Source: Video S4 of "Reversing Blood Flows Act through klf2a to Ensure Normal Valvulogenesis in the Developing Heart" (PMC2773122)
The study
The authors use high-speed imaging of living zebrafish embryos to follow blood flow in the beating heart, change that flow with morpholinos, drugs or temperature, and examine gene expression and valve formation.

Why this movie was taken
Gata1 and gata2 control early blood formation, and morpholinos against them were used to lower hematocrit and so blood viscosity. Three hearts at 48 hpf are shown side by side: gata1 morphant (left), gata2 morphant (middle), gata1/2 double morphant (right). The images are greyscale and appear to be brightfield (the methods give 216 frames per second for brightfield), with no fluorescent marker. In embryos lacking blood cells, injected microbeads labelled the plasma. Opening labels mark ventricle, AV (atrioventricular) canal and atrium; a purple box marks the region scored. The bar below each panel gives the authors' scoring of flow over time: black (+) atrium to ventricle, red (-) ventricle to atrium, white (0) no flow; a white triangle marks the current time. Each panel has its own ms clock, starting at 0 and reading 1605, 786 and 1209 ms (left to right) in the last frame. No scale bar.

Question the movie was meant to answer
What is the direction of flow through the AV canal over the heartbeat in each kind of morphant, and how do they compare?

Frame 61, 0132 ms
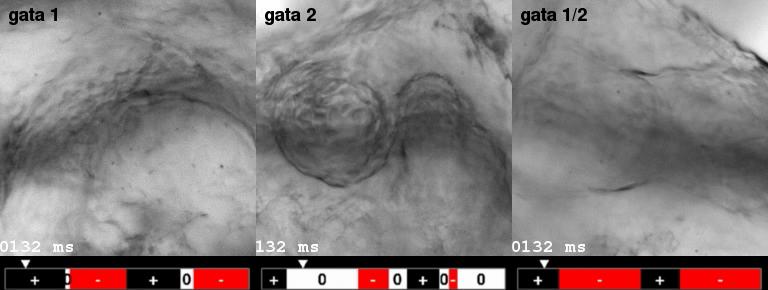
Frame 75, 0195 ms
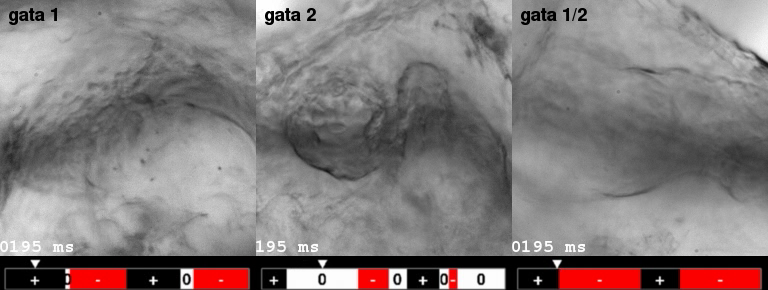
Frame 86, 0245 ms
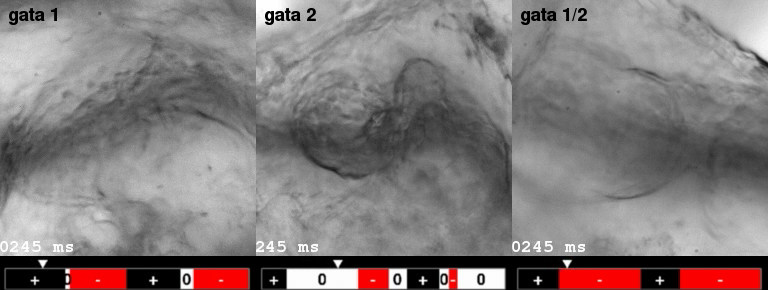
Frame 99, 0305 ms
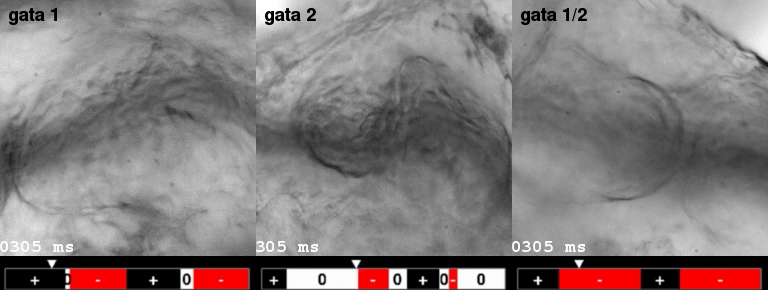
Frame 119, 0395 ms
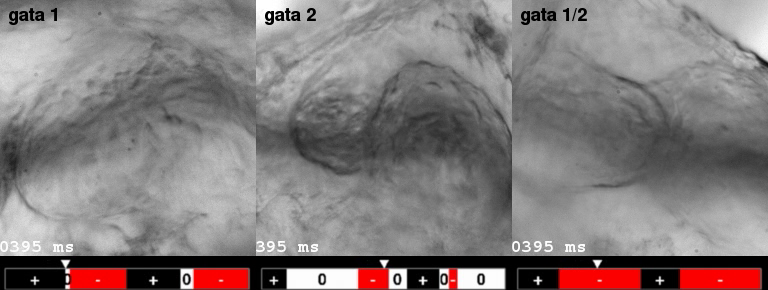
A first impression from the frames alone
Sustained atrial contraction may hold off backflow in gata2, so flow direction may depend on chamber overlap as well as on the canal seal. Seen: the gata2 atrium shrinks to a narrow finger and stays small through most of ventricular contraction (about 130-245 ms), with no flow scored. Reversal is scored only from about 310 ms, as the atrium broadens. In gata1 the atrial arch rises during ventricular contraction, and reversal is scored throughout. Known: canal flow follows the pressure difference between the chambers, and an embryonic canal has no mature leaflets. Inference: a contracted atrium opposing the ventricle could prevent backflow even through an imperfect seal, so atrioventricular delay and atrial contraction length may explain part of the difference between morphants. Against this, the brief gata2 leak at 606-631 ms occurs while the atrium is still narrowing.

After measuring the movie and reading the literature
Backflow does not consistently wait for atrial relaxation
In one zebrafish heart with few blood cells the end of the atrium next to the valve region does stay narrow while the ventricle contracts, but backflow is scored only once that contraction has ended, and across the three hearts backflow began with or after atrial relaxation in just 3 of 6 reversals, so a contracted atrium is not a sufficient explanation.

The first reader saw something real. In the gata2 heart the atrium next to the canal narrows to a finger and stays narrow through most of ventricular shortening, while the authors score no flow. Its wall then widens from about 310-330 to 380 ms, and reversal is scored from 314 ms. In gata1 the atrium refills as the ventricle shortens, and reversal is scored throughout.

Two details change the meaning. Ventricular shortening in gata2 is already over when the late reversal starts: the left wall is at its inner limit at 290-345 ms and relaxing from about 363 ms. So a protective atrial squeeze is not being lost against a contracting ventricle. And only the canal end is narrow: on the venous side, material moves toward it from about 180 ms after beat onset in 2 of 2 beats, which suggests refilling during the no-flow phase.

The proposed rule, that backflow waits for atrial relaxation, holds for 3 of 6 reversals in this movie. It fails in both gata1/2 beats, where reversal leads relaxation by about 60-70 ms, and in the gata2 leak at 608-631 ms. In wild type, 3 of 3 traced no-flow phases of Video S7 have the atrial arch rising while the ventricle shortens, although these panels look like one embryo and arch height is a weak proxy for volume. The order no flow, then reversal, then forward flow is also drawn for controls at 36, 72 and 84 hpf (Fig S1), so it is not special to gata2.

A squeezed canal that loosens near end-systole is the better account, at 0.5. Pinched canal texture is seen in 2 of 2 gata2 beats, and its loosening in the one beat recorded to that point. But loosening is visible at or slightly after scored onset and together with atrial widening, so the two are not separated. That a seal stops flow is inferred: lumen, pressure and calcium were not measured, and canals of the other hearts were not traced. Atrial expansion may add to the late backflow, and heart rate differs between the hearts.

The paper plots the flow order (Fig 2C, Fig S4A) but none of the figures I viewed plots wall motion against it; Fig S3 reports normal patterning in the gata morphants. Earlier canal opening with more backflow is known from raised afterload (PMC8779957), and regurgitation in atrial diastole from modelling (PMC3751826). What is left as new is the timing in these three hearts, one per morphant, with manual scoring that differs between two beats.

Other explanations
(a) Contracted atrium opposing the ventricle (the first reader's idea): 0.15 as a major cause. For: gata2 AV-end widening and late reversal agree within about 20 ms, and gata1 atrial relaxation (about 400 ms, and about 1200 ms in beat 2) precedes reversal in 2/2 beats. Against: it fails 3 of 6 reversals. gata1/2 reversal is scored from 204 and 806 ms while the atrial top still moves inward until 231-272 and about 872 ms (2/2 beats); the gata2 608-631 ms leak occurs while the atrium narrows. In 1.5 Hz wild type the first-beat early reversal (208-274 ms) occurs with the arch at its lowest. gata2 ventricular shortening is already over at late onset. It needs chamber pressure or altered atrial relaxation, which cannot be tested here.

(b) Atrial expansion drawing blood back at end-systole, for late onset only: 0.4 as contributor; timing fits 1 of 1 gata2 late reversals, cause untested.

(c) Heart rate, about 2.15 Hz here against 1.25 (gata1) and 1.65 Hz (gata1/2): 0.3 as contributor. S7 labels wild type at 2.4 Hz 22% retrograde, with the late-reversal order. One heart each, so untested.

(d) Scoring limits: 0.25 as contributor to exact boundaries; the two gata2 beats already differ. They are unlikely to create the whole no-flow phase, which Fig 2C also shows.

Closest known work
Nearest opened: PMC8779957 (passages). In zebrafish with raised afterload the AV junction opens significantly earlier in the cycle and retrograde fraction rises about threefold by 56 hpf. Same: canal opening time accompanies backflow. Differs: drug treatment, no gata morphants, no atrial-shape trace.

PMC3751826 (passages): CFD in wild type; reversal with ventricular systole, regurgitation attributed to atrial diastole, less reversal with a small canal. Same: both factors named. Differs: 2D model.

PMC11346936 (passages): medaka; negative AV pressure drop gives retrograde flow near the end of ventricular filling. It cites Bulk et al. 2016 (J Biomech) on mechanisms of retrograde AV flow, the most direct by title, not found in the PMC search and not read.

PMC2773122 is the source. PMC5769631 was seen in search, not opened.

Left as new: only the wall-to-flow timing in these three hearts, in particular that gata2 late backflow follows the end of ventricular shortening (1 of 1).

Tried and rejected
Frame differences: frames 2-30 are a static title; a larger step about every 30 frames looks like compression. Optical flow in the canal box follows wall motion, so it was not used as blood velocity. The y=110 atrial edge trace jumps between walls, so y=90 was used. Small jumps in the gata1 ventricle (near 560 ms) and gata1/2 atrial traces (near 80 and 430 ms) are tracker slips. In S7 the 3 Hz ventricle trace followed a static edge and was discarded; the 1.2 Hz arch trace after 700 ms is unreliable; the 1.5 Hz ventricle trace jumps (227 to 207) and was not counted. A canal-opening repeat in gata2 could not be checked because the panel ends at 786 ms. Canal lumen was not traced in S7 or the other morphants.

